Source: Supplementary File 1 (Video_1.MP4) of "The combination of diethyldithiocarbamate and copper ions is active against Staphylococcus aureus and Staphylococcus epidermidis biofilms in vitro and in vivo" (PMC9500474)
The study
The authors test diethyldithiocarbamate (DDC, a metabolite of the alcoholism drug disulfiram) combined with copper ions (Cu2+) on planktonic and biofilm cultures of Staphylococcus aureus and Staphylococcus epidermidis, and check its toxicity.

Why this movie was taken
It is the flow experiment in the Bioflux system. Methicillin-resistant S. aureus (MRSA) strain Mu50 was left to attach for 30 min at 37°C without flow, then exposed for 24 h at 37°C to steady flow (0.5 dyne/cm2). Two panels side by side: left, nutrient medium alone (half-strength tryptone soy broth); right, the same medium with 8 µg/ml DDC + 32 µg/ml Cu2+. Brightfield, 20× objective, no stain or fluorescent marker, so the image does not report whether cells are alive. One image every 15 min; the caption gives 8 frames per second, or 2 h per second of movie. No clock is printed in the frames shown. Scale bar 50 µm in each panel.

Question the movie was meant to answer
How do the attached bacteria in each panel change over 24 h of flow, and do the two conditions differ?

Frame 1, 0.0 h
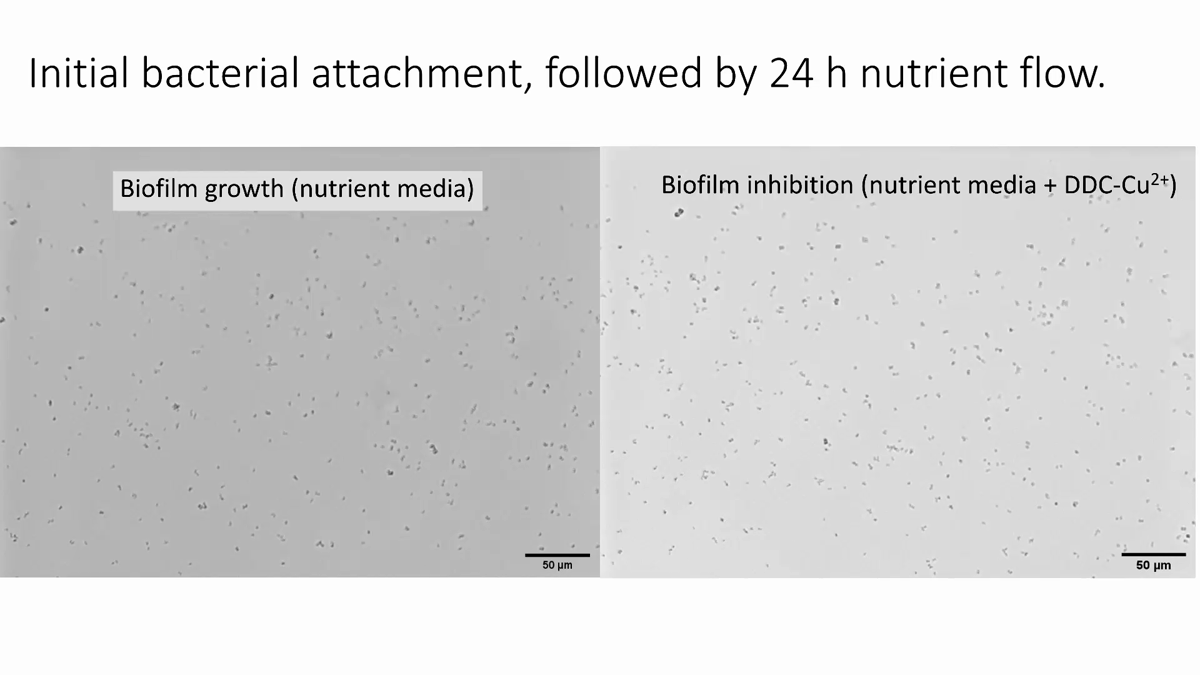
The system is a founding population of *S. aureus* Mu50, non-motile cocci that have settled on the floor of a flow channel and must now hold on, divide and build a biofilm. In staphylococci generally, wall teichoic acids and surface proteins such as the autolysin Atl make the first contact. Daughter cells then stay together through surface adhesins, polysaccharide and extracellular DNA, while flow brings nutrients and carries away loosely held cells. The experiment asks whether DDC-Cu2+ interrupts this step from attached cell to biofilm. DDC and copper form a water-insoluble complex at once when mixed (PMC9784289). This lipophilic complex probably carries the metal across the membrane, where excess copper can disrupt iron-sulfur clusters; in *S. aureus* it also inhibits the glycolytic enzyme GapA (PMC6350627).

At this moment both populations are at the attachment stage: single cocci, pairs and a few small clumps lie scattered with mostly bare surface between them, and neither has formed microcolonies. The pairs are probably cells caught in division or not yet separated. The treated field starts with slightly more attached objects than the control (roughly 380 against 325), so a sparser start in view could not explain weaker growth there later. How many loose cells wait upstream in each channel is unknown. Contrast comes only from cells refracting light, so living and dead cocci would look alike.

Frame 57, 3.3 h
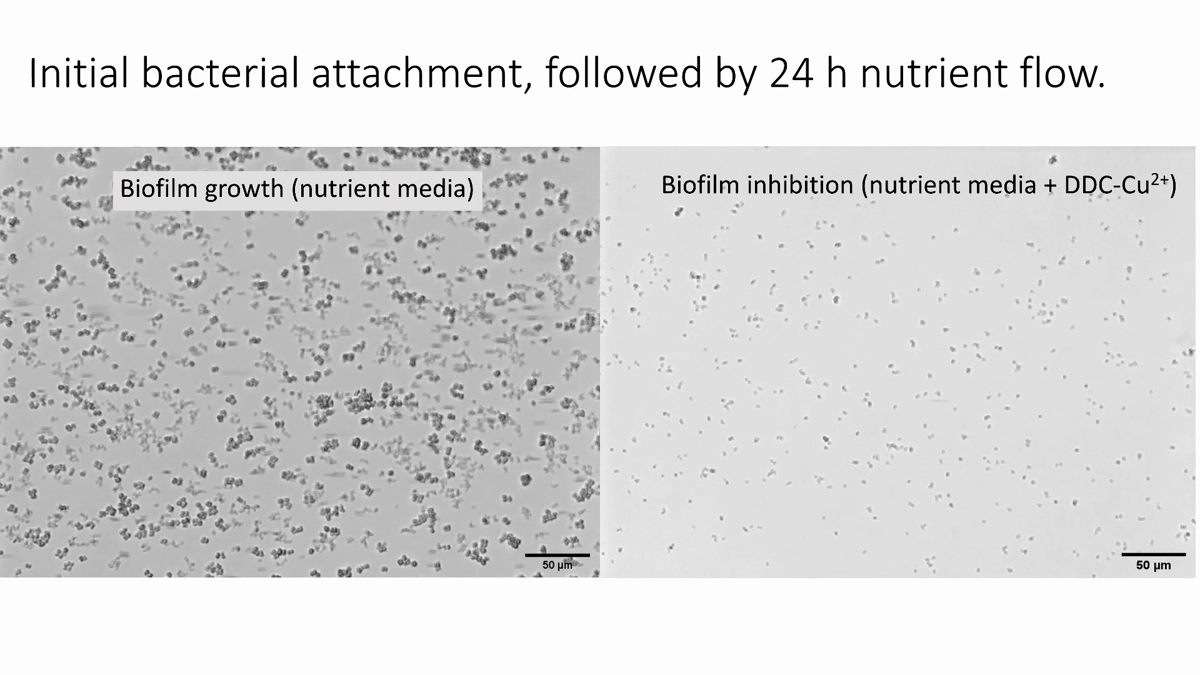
The untreated cocci move from attachment to microcolony formation by two routes, capture of drifting clumps and division in place, while those under DDC-Cu2+ stay attached without multiplying. Capture comes first: within 15 min every control founder is still at its place, yet about 130 new objects lie between them, mostly ready-made clusters about twice the founders' size. Division could not scatter clusters over bare surface that fast, so flow must have delivered them; streaks along the flow show more passing. The founders then grow too, spreading as thin, flat patches of joined cells, as expected if daughters stay bound. By 3.3 h cells cover roughly a third of the control surface, from about 3% at the start.

The treated founders all remain, with no detectable loss, and only a few new objects settle among them. Their outlines enlarge by about a third in the first hour and then stop, which could be a last bout of growth or a small focus change. DDC-Cu2+ thus appears to block growth early without stripping adhesion, plausibly through copper overload, though arrest and death cannot be distinguished here. The difference in clump delivery appears so soon that unequal supplies of loose cells may contribute, alongside the treatment.

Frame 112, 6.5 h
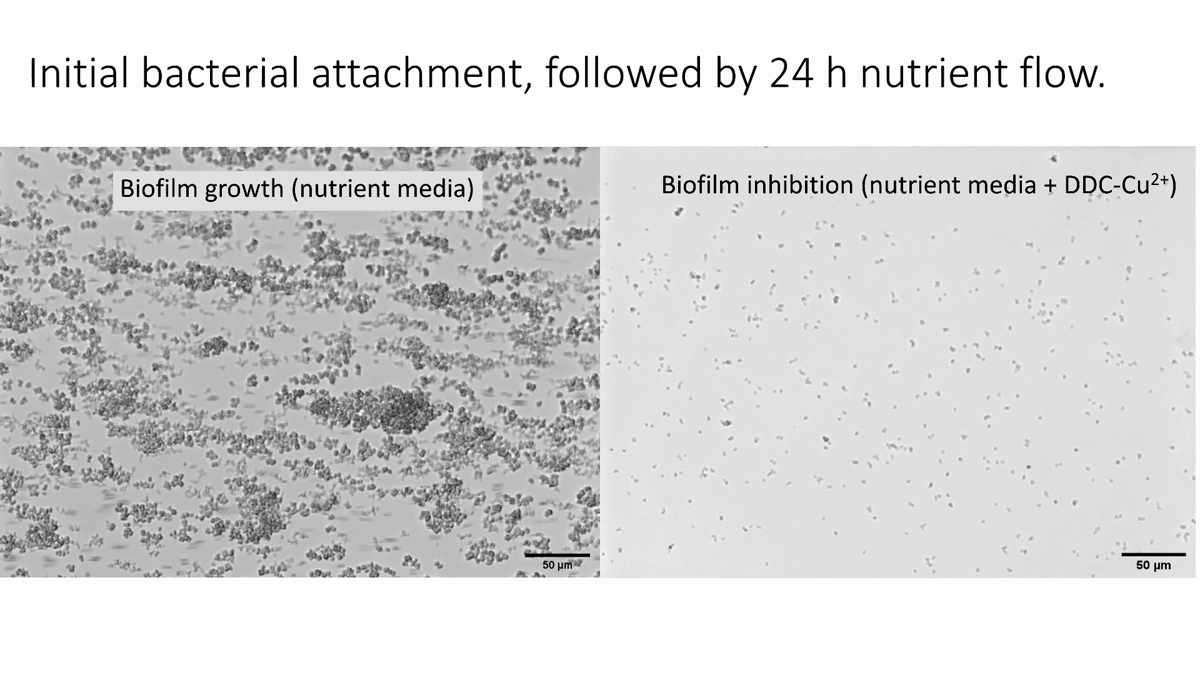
The untreated cocci are now joining neighbouring microcolonies into multicellular aggregates drawn out along the flow, while the cells under DDC-Cu2+ remain at the attachment stage. The central control aggregate roughly doubles in length, from about 50 to 100 µm, and becomes denser, consistent with cells piling up in layers. Its growth is not steady: between 5.0 and 5.25 h its dense part shifts and it lengthens abruptly downstream, and by 5.5 h the added end has gone. Such fast changes suggest capture, sliding and shedding of cohesive clumps on top of division. Shear probably pulls clumps into strings, and existing aggregates catch passing cells, leaving bare lanes between them. Surface coverage rises less than several unhindered doublings would predict, from about 37% to 60-65%, so stacking, washout or slow growth must hide some division.

Nearly all treated founders hold the same positions without forming colonies. Two or three small dark specks appear on or beside attached cells, either passing material that they caught or precipitate of the poorly soluble copper-DDC complex. The block now outlasts the control's early growth, making a brief lag less likely, though later recovery remains possible.

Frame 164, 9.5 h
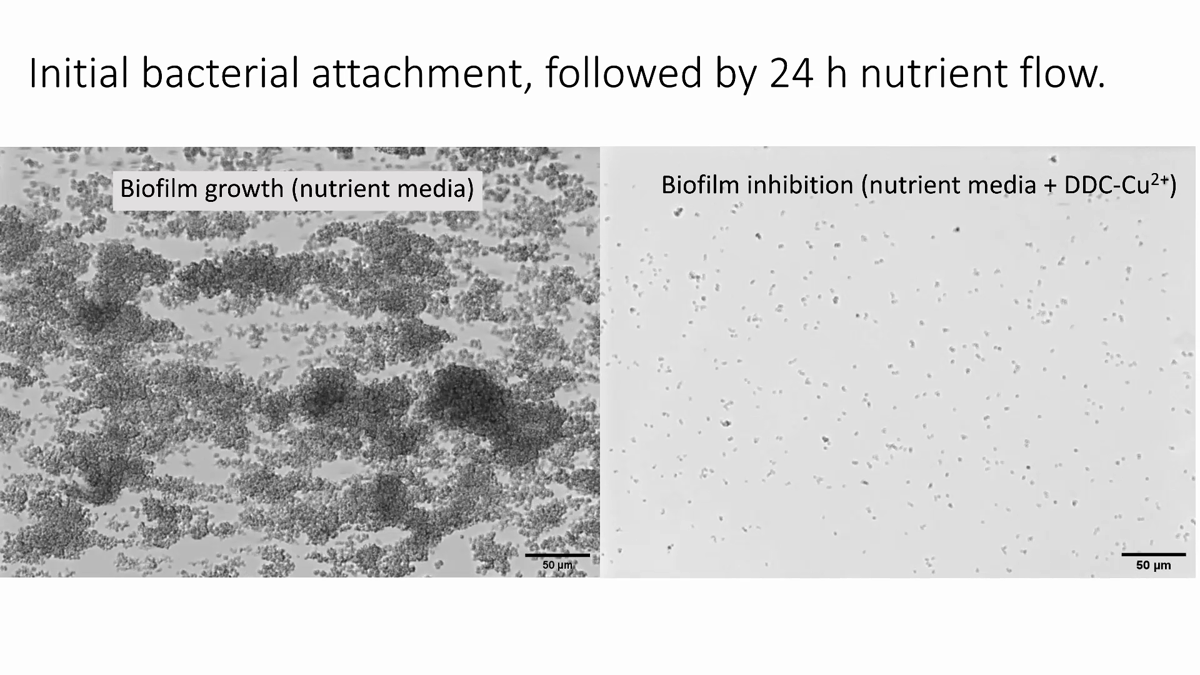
The untreated cocci are now building upward as well as outward, turning flow-aligned aggregates into a connected, multilayered biofilm, but their largest masses are still mobile. The central mound darkens from about 7 h until its core blocks much of the light, while that core creeps some 40-50 µm downstream by 9.5 h. It is therefore being deformed or dragged by shear as it thickens, and division, captured cells and compaction could all add to its density. Neighbouring colonies fuse across formerly bare lanes, and cells come to cover about 85% of the surface. In thick staphylococcal biofilms, inner cells often run short of oxygen and shift metabolism; that may be starting here, but brightfield cannot show it.

Whole clumps also pass through. One enters upstream at about 7.25 h, travels roughly 175 µm in 45 min toward the mound, and is gone by 8.25 h; an older clump beside the mound's lane leaves its place by 8.5 h, probably carried downstream. At a similar shear, 0.45 dyne/cm2, other *S. aureus* aggregates also shed cells and roll downstream (PMC6637047).

Under DDC-Cu2+, nearly all cocci keep their positions and form no colonies. A few more dark specks appear on or beside them, either captured material or precipitate. Adhesion thus persists without visible recovery of growth.

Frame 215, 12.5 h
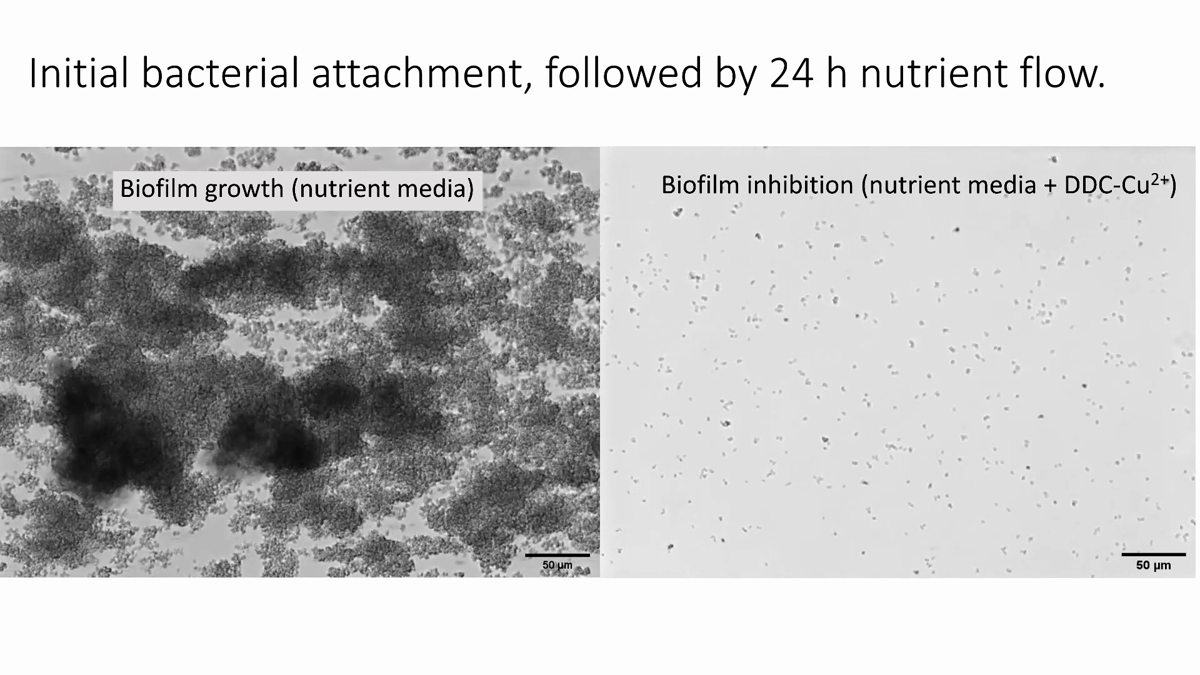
The untreated biofilm now thickens in two ways: attached cells keep filling in the carpet, while large cohesive clumps detach, travel and lodge again. The creeping central mound, by now the densest mass, breaks away between 9.75 and 10.0 h. In the same interval a dense clump arrives from upstream; it advances about 45 µm by 10.5 h, then slows, lodges and darkens. A third mass, downstream, loosens at about 10 h, rolls or slides more than 100 µm and leaves the view by about 11.75 h. Another clump appears beside the first arrival by 11.25 h, moves on about 30 µm, and holds from 11.75 h. Shear probably drags clumps held together by matrix until the rougher carpet catches them; growth and further capture could both explain the later darkening. The surrounding carpet changes more gradually, closing bare lanes as expected from division in place.

Under DDC-Cu2+, the same scattered cocci remain without colonies, but about eight of them acquire a compact dark speck on or beside the cell, each appearing abruptly and then staying. That fits captured material or copper-DDC precipitate rather than division, which would add cells of ordinary contrast. With no visible recovery by 12.5 h, a short lag is unlikely, but arrest and death still look alike.

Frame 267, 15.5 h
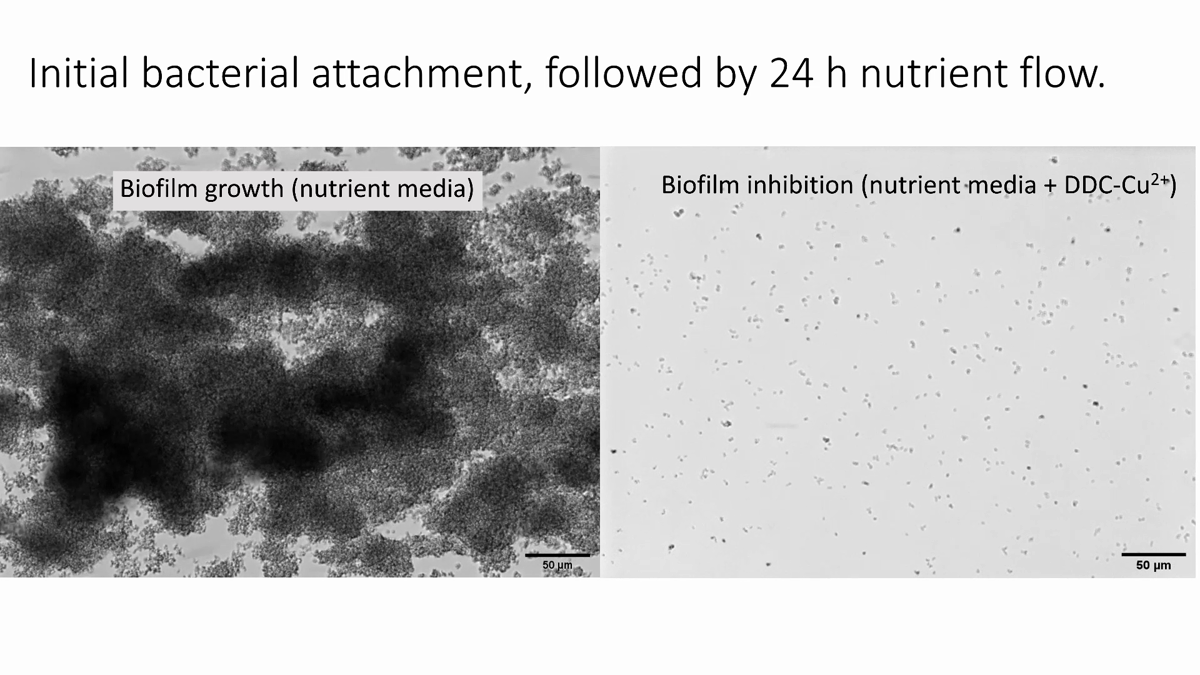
The untreated biofilm is now consolidating, with most thickening coming from growth within anchored masses rather than from travelling clumps. The two clumps that lodged by 12.5 h hold their positions for three hours while they darken and spread gradually. The carpet between them also becomes denser, and a pale gap beside the downstream clump fills in. This slow, local change fits division in place within a cohesive matrix, although capture of single cells could add to it. Arrivals have not stopped: between 15.0 and 15.25 h a dense patch appears at the downstream end of the central mass, too fast for division, so it is probably a lodged or shifted clump. Some bare lanes persist, perhaps where shear keeps removing cells.

Under DDC-Cu2+, the founders still form no colonies. About half a dozen new dark specks settle, mostly on or beside attached cells although these occupy little of the surface, and short streaks show material passing. The founders themselves therefore seem to catch, or to nucleate, this material, while visible multiplication stays absent.

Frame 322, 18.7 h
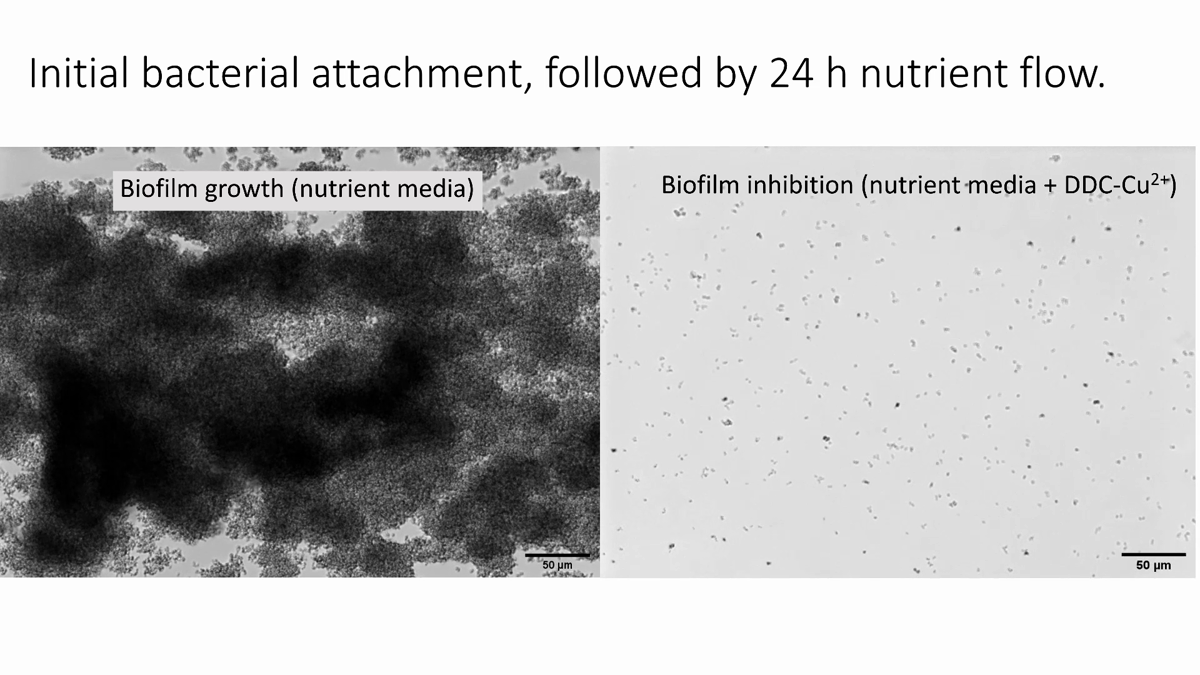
The untreated biofilm is maturing mainly by thickening in place, without the large clump movements seen before 12.5 h. The largest dense mass keeps its position while its core darkens and spreads into the neighbouring carpet, and a smaller lobe at its flank grows denser between about 16 and 17 h, then stays. The patch that appeared at about 15.25 h also holds and darkens, which supports a clump that lodged firmly. Division within a matrix that now resists this shear, plus capture of single cells, would explain this. Only about 3% of the surface is still bare by 18.7 h, down from about 7%, so most of the added biomass probably goes upward. The darkest cores pass so little light that further growth, slowing or starvation inside them would be hard to see.

Under DDC-Cu2+, the founders still form no colonies after 18.7 h, and essentially all remain in place. About a dozen new dark specks appear, the most in any interval so far, again nearly all on or beside founders. Captured debris or clumps and copper-DDC precipitate both fit, and neither shows that the cells are alive. Sustained growth is absent.

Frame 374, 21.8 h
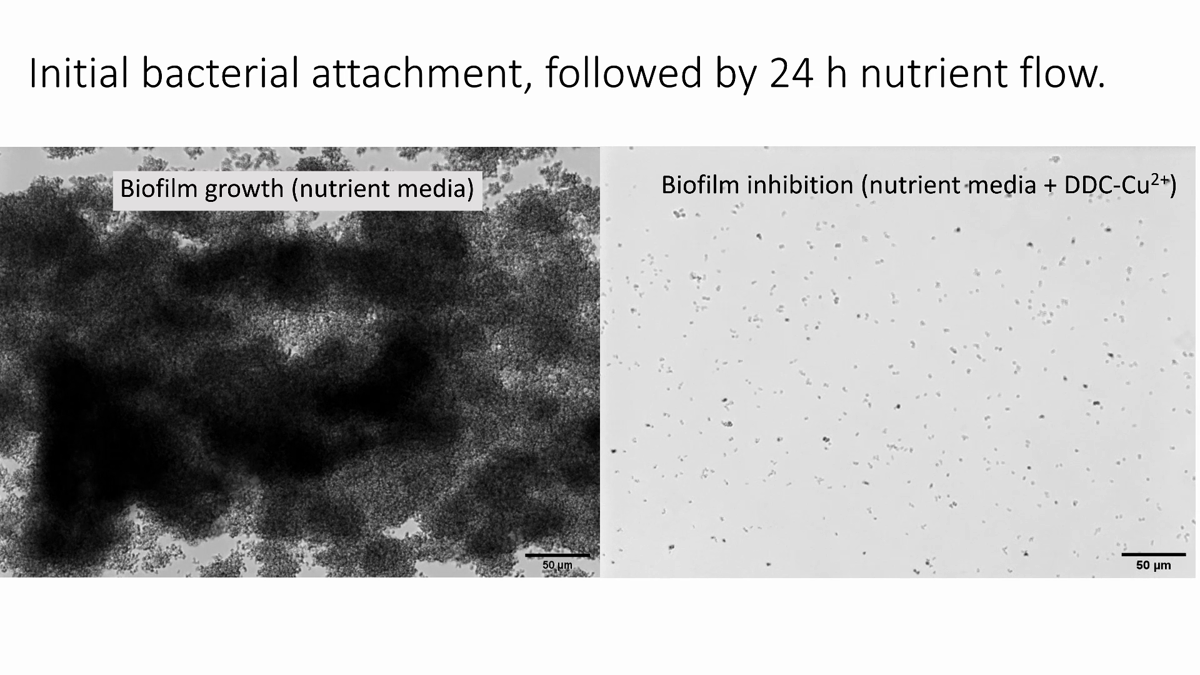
The untreated biofilm is still gaining mass in place. The dense cores keep their positions while they darken and their edges blend into the surrounding carpet: the nearly opaque part expands from about a fifth to almost a third of the field. The small bare gaps narrow further, and no large clump arrives or leaves. Division within anchored layers best explains such gradual change, with single-cell capture possible. Overall darkening runs about a third slower than in the previous three hours. Limited oxygen and nutrients in deep layers, or shear trimming the surface, could cause this, but nearly opaque cores also hide further thickening, so real growth may have slowed less than it seems. In other *S. aureus* biofilms, agr quorum sensing drives late dispersal through phenol-soluble modulins and proteases. No such mass release is visible here, and strains with reduced glycopeptide susceptibility, like Mu50, more often lack agr function (PMC3391297).

Under DDC-Cu2+, the same scattered cocci stay attached without forming colonies. A brief streak at about 19.3 h shows passing material, and a few more dark specks settle on or beside them. Nearly a day without outgrowth indicates a sustained block, though killing and stasis remain indistinguishable.

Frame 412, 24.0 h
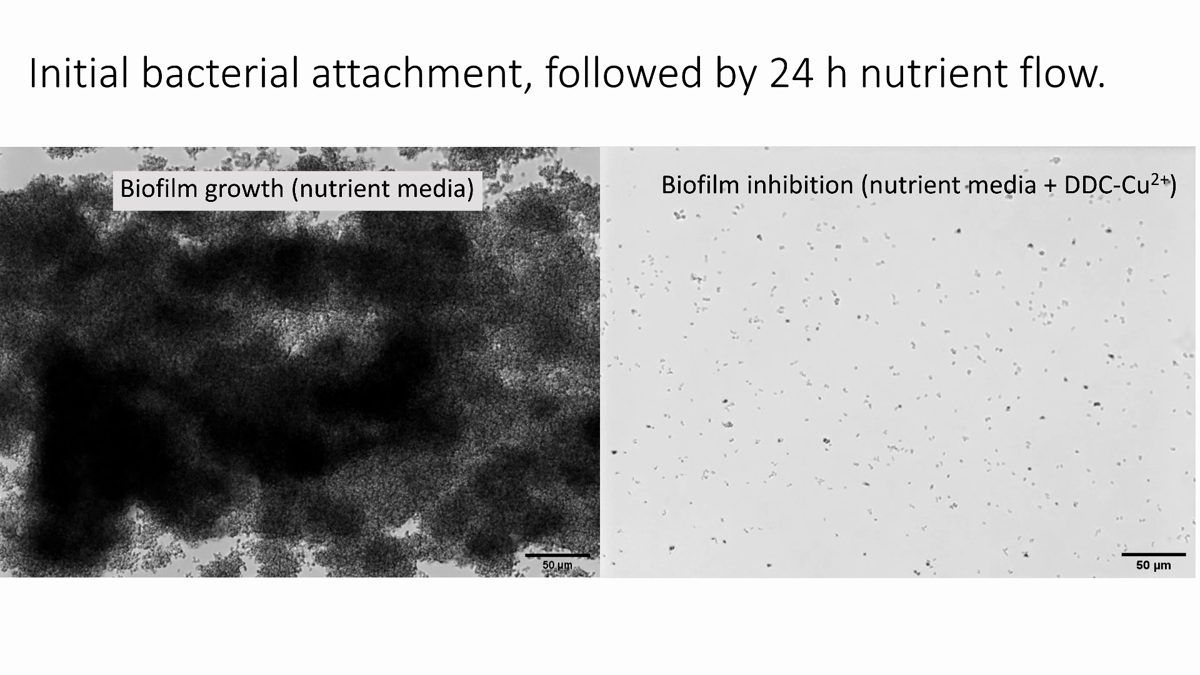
The untreated biofilm ends the day anchored but not yet at a plateau: its masses go on thickening in place, and no large clump arrives or leaves. The nearly opaque part still expands by about 3% of the field per hour, to nearly 40% at 24 h, as upper layers and cores darken and the thin window between them dims. The last bare gaps at the margin hardly change. Division in place probably continues where medium reaches the cells, partly offset by shedding of single cells too small to follow here. No mass dispersal occurs within 24 h.

Under DDC-Cu2+, essentially every founder present early on is still attached and none has formed a microcolony; only a few more dark specks appear. The treatment therefore blocks the step from attachment to colony growth throughout the flow period without removing the cells. The contrast probably has two parts: founders fail to multiply locally, and few clumps arrive to reseed the field, either because upstream growth is blocked too or because fewer loose cells were there from the start. Whether the remaining cells are dead or arrested, and what DDC or copper would do alone, this movie cannot show.

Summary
Attached *S. aureus* cells build a biofilm when daughters stay bound together, passing clumps are captured, and these gains outpace removal by shear. At 0 h both channels held scattered cocci on mostly bare surface. In medium alone, about 130 drifting clusters settled among the founders within 15 min, and the founders then grew into flat patches, so cells covered roughly a third of the surface by 3.3 h. By 6.5 h they formed aggregates drawn out along the flow, and by 9.5 h a connected, multilayered biofilm. Until about 11.75 h, dense clumps arrived, crept, rolled and left; even the central mound crept 40-50 µm downstream and broke away just before 10 h. Transport as well as division therefore shaped the film. From 12.5 h, mostly anchored masses darkened and spread in place. Overall darkening slowed after 18.7 h, partly because opaque cores hide further thickening, but the nearly opaque area was still expanding at 24 h.

Under DDC-Cu2+, essentially all founders kept their positions for 24 h and formed no microcolonies; roughly three dozen dark specks appeared, nearly all on or beside founders. Copper overload is a plausible cause, but the movie does not test it.

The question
The conditions differ strongly, and the movie shows this clearly for the one field per condition. Untreated cocci progress from scattered cells (0 h) to aggregates (6.5 h), thick masses (12.5 h) and a nearly confluent biofilm with a few gaps (18.7 and 24 h). Treated cocci remain scattered throughout. The separation never reverses, and sparser starting attachment in view cannot explain it. However, it begins within 15 min as unequal delivery of clusters, which may reflect different supplies of loose cells as well as the treatment. The firmer evidence for a growth block is that control founders spread in place by 1-2 h while treated founders do not in 24 h. The mechanism is answered only partly: the movie cannot separate killing from arrest, DDC from copper, or reduced division from reduced reseeding, and it shows no replicates.

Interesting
First, treated founders resist shear for a day without visible colony growth: all of about 370 followed were still in place. Adhesion may not require active growth, and dead cells could remain as a scaffold. Persistence is clear; viability is unknown. Live/dead staining, then drug-free flow to look for regrowth, would test this.

Second, dark specks accumulate under treatment (about 12 by 12.5 h, 31 by 18.7 h, 39 by 24 h), and 34 of the last 39 touch founders, although founders and their immediate surroundings fill only about 8% of the surface. The preference for cells is clear; their nature is not. Cells may catch debris or clumps, or the water-insoluble copper-DDC complex (PMC9784289) may deposit on them. Cell-free treated medium, a DNA stain and elemental mapping would distinguish these.

Third, large untreated clumps move before about 12 h but mostly hold afterwards. Rolling, shedding *S. aureus* aggregates have been seen at similar shear (PMC6637047). Stronger matrix could anchor them later, or the thick film could shelter them or alter local flow. The change is moderately certain in this field; its cause is not. Replicate fields, DNase or protease pulses at different ages, and shear steps with flow-tracking beads would test these ideas.

